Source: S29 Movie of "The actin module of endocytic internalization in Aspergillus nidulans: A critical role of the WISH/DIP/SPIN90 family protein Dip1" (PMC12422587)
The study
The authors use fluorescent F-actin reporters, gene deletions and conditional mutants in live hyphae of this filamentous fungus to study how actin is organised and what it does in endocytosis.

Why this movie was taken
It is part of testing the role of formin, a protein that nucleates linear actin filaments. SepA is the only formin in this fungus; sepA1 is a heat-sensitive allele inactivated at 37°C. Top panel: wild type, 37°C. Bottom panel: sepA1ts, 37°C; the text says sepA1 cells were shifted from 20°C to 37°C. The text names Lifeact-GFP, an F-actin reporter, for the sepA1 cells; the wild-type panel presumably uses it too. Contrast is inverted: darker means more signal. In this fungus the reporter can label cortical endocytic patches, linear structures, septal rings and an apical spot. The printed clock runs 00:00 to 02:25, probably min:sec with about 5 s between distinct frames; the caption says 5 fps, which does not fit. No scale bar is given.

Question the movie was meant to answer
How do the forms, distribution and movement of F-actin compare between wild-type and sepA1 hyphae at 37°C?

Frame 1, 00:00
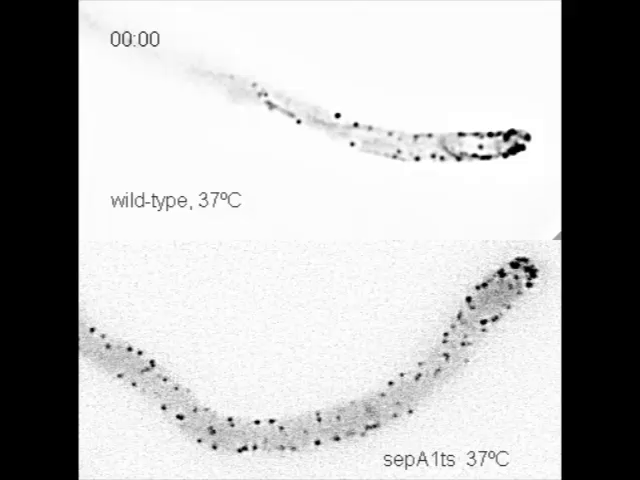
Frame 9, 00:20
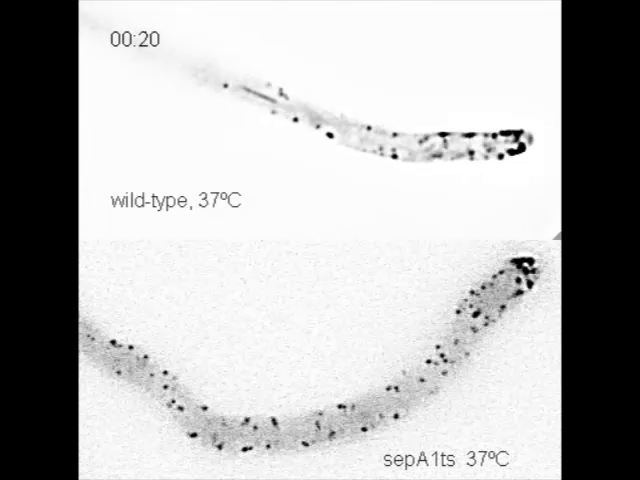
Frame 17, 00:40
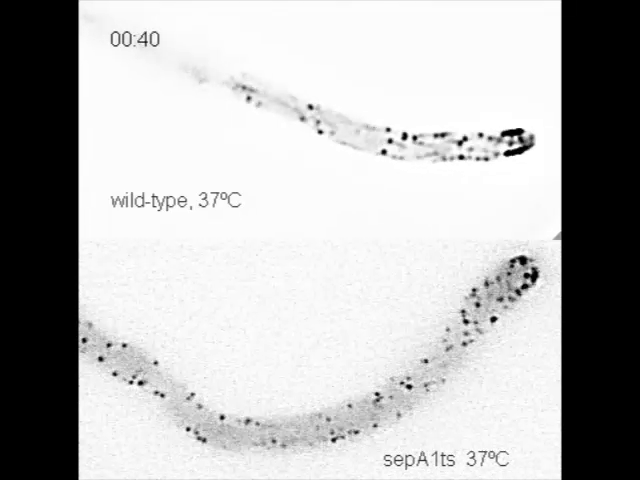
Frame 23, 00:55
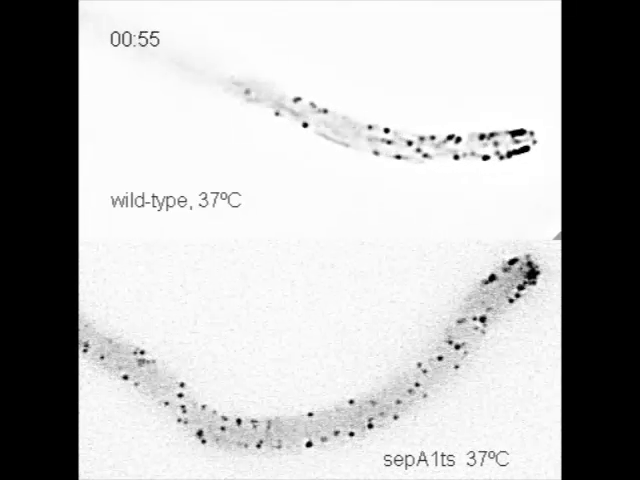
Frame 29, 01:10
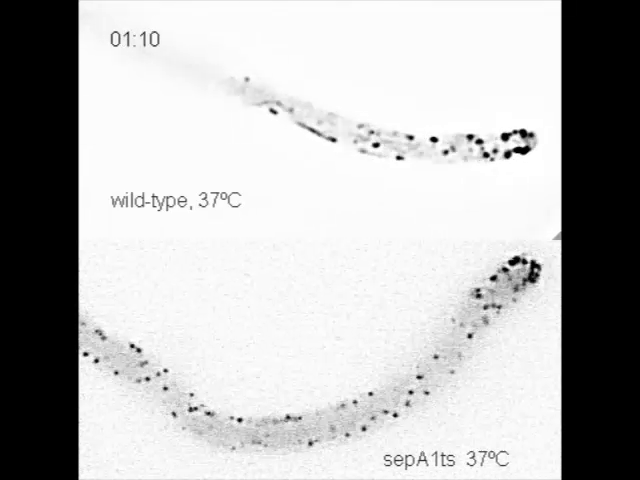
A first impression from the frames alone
Long F-actin cables travel away from the tip at a shared pace while patches stay; no counterpart in sepA1. Seen: successive wild-type cables (rear cable 00:00-00:50, flank rod 00:55-01:25, second rod from 01:20, bowed pair to 01:55) retreat about one hyphal width per 20-30 s on both flanks, and cortical patches do not move with them. The wild-type tip advances only about a quarter of a width in the whole movie, so the cables retreat many times faster than the tip advances and are not simply left behind by it. No long travelling cable is seen in sepA1. Inference: one shared driver, either sliding by a motor or treadmilling from a formin source nearer the tip, and a need for SepA, direct or indirect. The study's other recordings name these structures actin worms; the common speed and the driver are not explained by the background.

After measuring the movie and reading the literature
Actin worms drift rearward, vanish without formin
In one normal fungal hypha, long actin bundles mostly travelled away from the growing tip, about twenty times faster than the tip advanced, and no travelling bundle was detected in one hypha whose actin-building protein formin was disabled; the paper already reports both results.

Two limits come first. Nothing here tests what moves the cables, and the claim of a common pace did not hold when measured. The sample is one wild-type and one sepA1 hypha.

In the wild-type hypha, long F-actin bundles behind the collar mostly travel away from the tip. Eight of 12 tracks run rearward at 0.84-1.61 px/s, roughly one hyphal width every 17-33 s; the other four are slow, static or slightly tipward. A slope test that needs no tracking agrees: 53 of 74 windows rearward, 10 tipward, and the bias flips when time is reversed. Its spread is broad (IQR 0.79-2.12 px/s). The two ends keep similar speeds in five of eight tracks and differ in three. The tip advances about 0.05 px/s, so the bundles are not simply left behind. Patches stay within about a pixel over one 5 s step; since they last only 7.8 s at 37C (Fig 14C), longer comparison is not possible.

No travelling bundle was detected in the sepA1 hypha: one long object against 38 in wild type, no travelling track, no slope-test window. Injected rods of median wild-type brightness were recovered in 37/60 to 54/60 trials, fainter ones mostly missed. Typical cables are therefore absent, but faint ones may remain.

Other wild-type movies repeat the rearward trend in 3 of 3, with uneven strength: 38 of 46 windows in S11, only 91 of 180 in S10, and S12 by eye. S11 also contains a tipward runner.

The need for formin is thus consistent but may be indirect. One shared driver is inferred by the reader, not seen. Motor sliding fits best in my view, but is untested; the authors argue against treadmilling on polarity, and report that worms lack tropomyosin and seem to arise from patches.

The source paper reports all the essentials: actin worms, their rearward movement, about 0.4 um/s with a plotted spread (Fig 4F), unknown propulsion, and their absence from sepA1 in this movie and Fig 16C. Its closest relative that I opened, Bergs 2016, describes tip-anchored tropomyosin cables in the same fungus.

A single worm folding in S10 is the only detail I did not find in print. It is one event, and colliding cables could explain it. The finding is real in direction, overstated in pace, and already published.

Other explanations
Mechanisms, all untested. Motor sliding, about 45%: for, similar end speeds in 5 of 8 tracks, both directions in S11; against, 3 of 8 tracks change length. Treadmilling, about 20%: for, it fits moving ends; against, the authors' polarity argument. Pushing by polymerisation at the tipward end, about 15%: for, folding in S10; against, worms move after detachment. Cytoplasmic flow or drift, about 5%: near-still tip excludes drift of the field; deep flow was not measured; a tipward runner argues against it. Unknown or mixed, about 15%. For the sepA1 absence: faint cables hidden by haze, about 10% (rods of 30 levels are mostly missed; Fig 16C agrees with real absence); indirect effect of swollen tips and lost polarity, not excluded (the authors call interpretation not straightforward).

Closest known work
Nearest: PMC12422587, the source (opened): same observation and conclusion from this very movie; left as new is only a per-track spread of speeds for S29. PMC4860496, Bergs 2016, A. nidulans (opened, passages): tip-anchored tropomyosin cables elongate at 0.58 um/s and photoconverted marks move away from the tip; Lifeact-GFP cables elongate at 0.09 um/s in one condition; differs in not concerning detached worms. PMC2605553, fission yeast For3 model (opened, passages): formin-made cables flow from cell tips; different organism, anchored cables.

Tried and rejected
Whole-hypha cross-correlation of the filtered image: -2 px per 5 s in wild type, 0 in sepA1, far below track speeds; probably diluted by static rows, so not used as a speed, but it goes against a uniform fast flow. Component tracking in S10 (wrong interval: 32 frames found, 40 exist) gave 4 of 9 tracks tipward; in S11 2 of 6 had negative velocity. The S10 and S11 kymographs show mainly rearward streaks, so I replaced tracking by the slope test. No um/s is measured by me: the movie has no scale bar. A failed word search was repeated.

